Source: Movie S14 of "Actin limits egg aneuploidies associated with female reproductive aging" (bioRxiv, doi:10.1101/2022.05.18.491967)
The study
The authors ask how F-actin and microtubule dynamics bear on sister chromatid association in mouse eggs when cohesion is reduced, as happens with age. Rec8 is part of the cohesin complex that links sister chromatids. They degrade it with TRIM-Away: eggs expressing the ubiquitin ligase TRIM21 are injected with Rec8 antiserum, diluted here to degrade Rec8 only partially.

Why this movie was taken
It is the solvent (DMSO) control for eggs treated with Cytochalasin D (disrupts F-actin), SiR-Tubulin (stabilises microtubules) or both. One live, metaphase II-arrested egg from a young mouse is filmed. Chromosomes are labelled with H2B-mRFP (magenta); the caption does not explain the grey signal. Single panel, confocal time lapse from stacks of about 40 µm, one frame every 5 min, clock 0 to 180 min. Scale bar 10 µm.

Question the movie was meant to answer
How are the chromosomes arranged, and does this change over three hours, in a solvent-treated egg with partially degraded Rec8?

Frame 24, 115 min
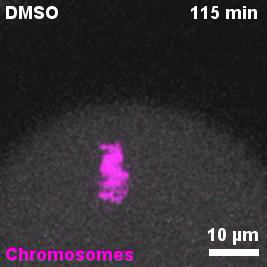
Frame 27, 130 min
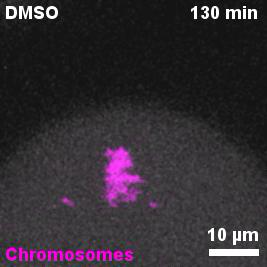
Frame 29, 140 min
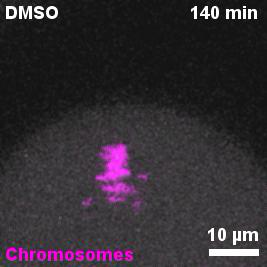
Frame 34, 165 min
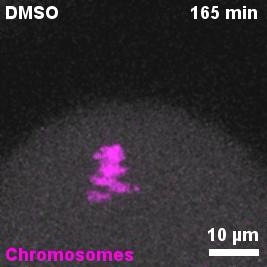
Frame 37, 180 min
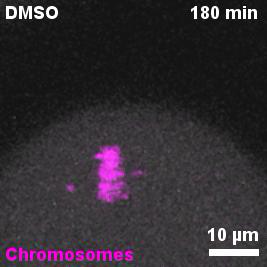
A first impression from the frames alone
Presumed separated sisters move in and out together about a nearly fixed midpoint. By eye the two deep bodies lie about 17 µm apart at 130 min, 10 µm at 135 and 140 min, and 14 µm at 145 and 150 min. Their midpoint stays within about 0.5 µm until 145 min, then shifts by about 1 µm at 150 min. Independent shuttling would not be expected to keep a midpoint while both half-distances change by 2-4 µm. Egg rotation could shorten the distance, but 17 to 10 µm needs roughly 55 degrees, which should turn the edge-on plate into a broad disc, and the plate stays narrow. Inference: the bodies stay mechanically linked (a residual chromatin or cohesin thread, or a shared bridging bundle), or the spindle changes its pulling symmetrically. Caveats: five time points, one pair, and at 135 min the partner is an arm close to the plate, so identity is assumed.

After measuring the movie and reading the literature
Separated chromatid pair seems to move symmetrically
In one cohesion-depleted mouse egg, two chromosome pieces on opposite sides of the plate seem to move in and out together for about 20 minutes, but the match depends on which pieces are followed, and similar separation and return is already shown in the paper.

The tests that would decide this claim (3D tracks, centromere and pole labels, a laser cut) cannot be run on this flattened, 5-minute movie. The tests that could be run came out weak or against it.

When cohesion is weakened, sisters of a metaphase II chromosome can come apart and be drawn to opposite sides of the spindle. The first reader saw two bodies at the deep end of the plate seem to move in and out about a fixed midpoint, and proposed a lasting link.

With the reader's identities the numbers hold: 17.1, 9.9, 9.8, 13.5 and 13.5 µm from 130 to 150 min, midpoint within 0.49 µm for four frames and 1.54 µm for five. Rotation does not explain this, as the plate stays narrow. But this is one pair in one egg. At 135 min one member is an arm on the plate; with the detached body of that frame instead, the midpoint range is 2.2 µm and the step correlation 0.06. Relative to the plate, steps agree in sign in 2 of 4 intervals, and one frame earlier the bodies move in opposite senses. Reordering one track gives P of 0.06-0.13, for a window picked by eye.

A fixed midpoint repeats in 0 of 2 other movies where a pair could be followed: it moves 3.4 µm in S3 and 2.3 µm in S6. What does repeat, in 2 of 5 movies opened, is leaving to opposite sides at about the same time; in S6 both also return. In this egg, 11 of 12 frames with detached bodies outside the window lack a clearly symmetric partner, although tilted pairs would be missed.

Some results favour coupling. Step correlations are 0.75 in S14, 0.88 in S3 (0.72 without the first step) and 0.92 in S6. Some null models give P near 0.01 for the four points. Signal between the bodies exceeds controls at 145 min. Shared departure and return could give the first, and blur the last, but I could not separate these.

The most likely account, untested as to cause, is ordinary separation and realignment with similar forces on each side. The paper already shows this kind of event: Fig. S4a and Movie S6 mark two chromatids leaving and realigning, and the published version describes repositioning to opposite sides of the equator. In the passages I read, neither tests pair coupling. The clip does not establish it.

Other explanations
Identity swap, which can act together with the best explanation (about 40% that at least one point is misassigned): three or more detached bodies are present at 140 and 145 min, steps reach 4-5 µm per frame, and R at 135 min is an arm. Brightness R/L of 0.70, 1.05, 0.77, 0.91 at 130, 140, 145, 150 min does not identify pairs, because other bodies are equally bright.
Residual chromatin or cohesin tether, about 8%: not excluded. Gap signal against parallel control lines is 2.97 (2.45-3.56) at 130 min, 5.03 (2.51-5.14) at 135, 4.70 (2.76-2.87) at 145 and 4.14 (2.52-4.02) at 150. The excess at 145 min speaks for a thread, but blur and compression near bright bodies could give it; the test had no positive control.
Bridging bundle or symmetric change of spindle pulling, about 12%: microtubules are unlabelled. From 135 to 140 min another right-hand body moves in by 14 px (2.8 µm) while the deep bodies move 0.5 µm or less in the lab frame, which argues against a whole-spindle change if identities hold.
Rotation or drift artefact, under 5%: plate stays narrow and within about 5 degrees of upright.

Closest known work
Nearest: PMC9858517 (opened, passages read), the published version of this study. Same system, same separation and realignment to opposite sides. Left as new: only the suggestion that a separated pair keeps a common midpoint, which this clip does not establish.
PMC6168270 (opened, passages read): partial cohesin cleavage in Drosophila; still-cohered centromeres oscillate across the plate, at lower amplitude than isolated chromatids. Differs: mitosis, no test of widely separated pairs in the passages read.
PMC3149067 (opened, passages read): uncoordinated chromatid scattering in arrested human cells; no pair coupling in passages read.
PMC12618256 (opened, passages read): tunable REC8 loss in mouse oocytes; no pair motion in passages read.
PMC4728446 (abstract only): bridging fibre between k-fibres of bi-oriented sisters.

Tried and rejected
Rotation as cause. Whole-spindle symmetric contraction (weak evidence against). Brightness as proof of sister identity (not discriminating). Thread search (inconclusive, no positive control, excess at 145 min). Independent-uniform null, P 0.005-0.013, favours the claim but ignores continuity and common start and return. S12 and S16 could not test pairing.

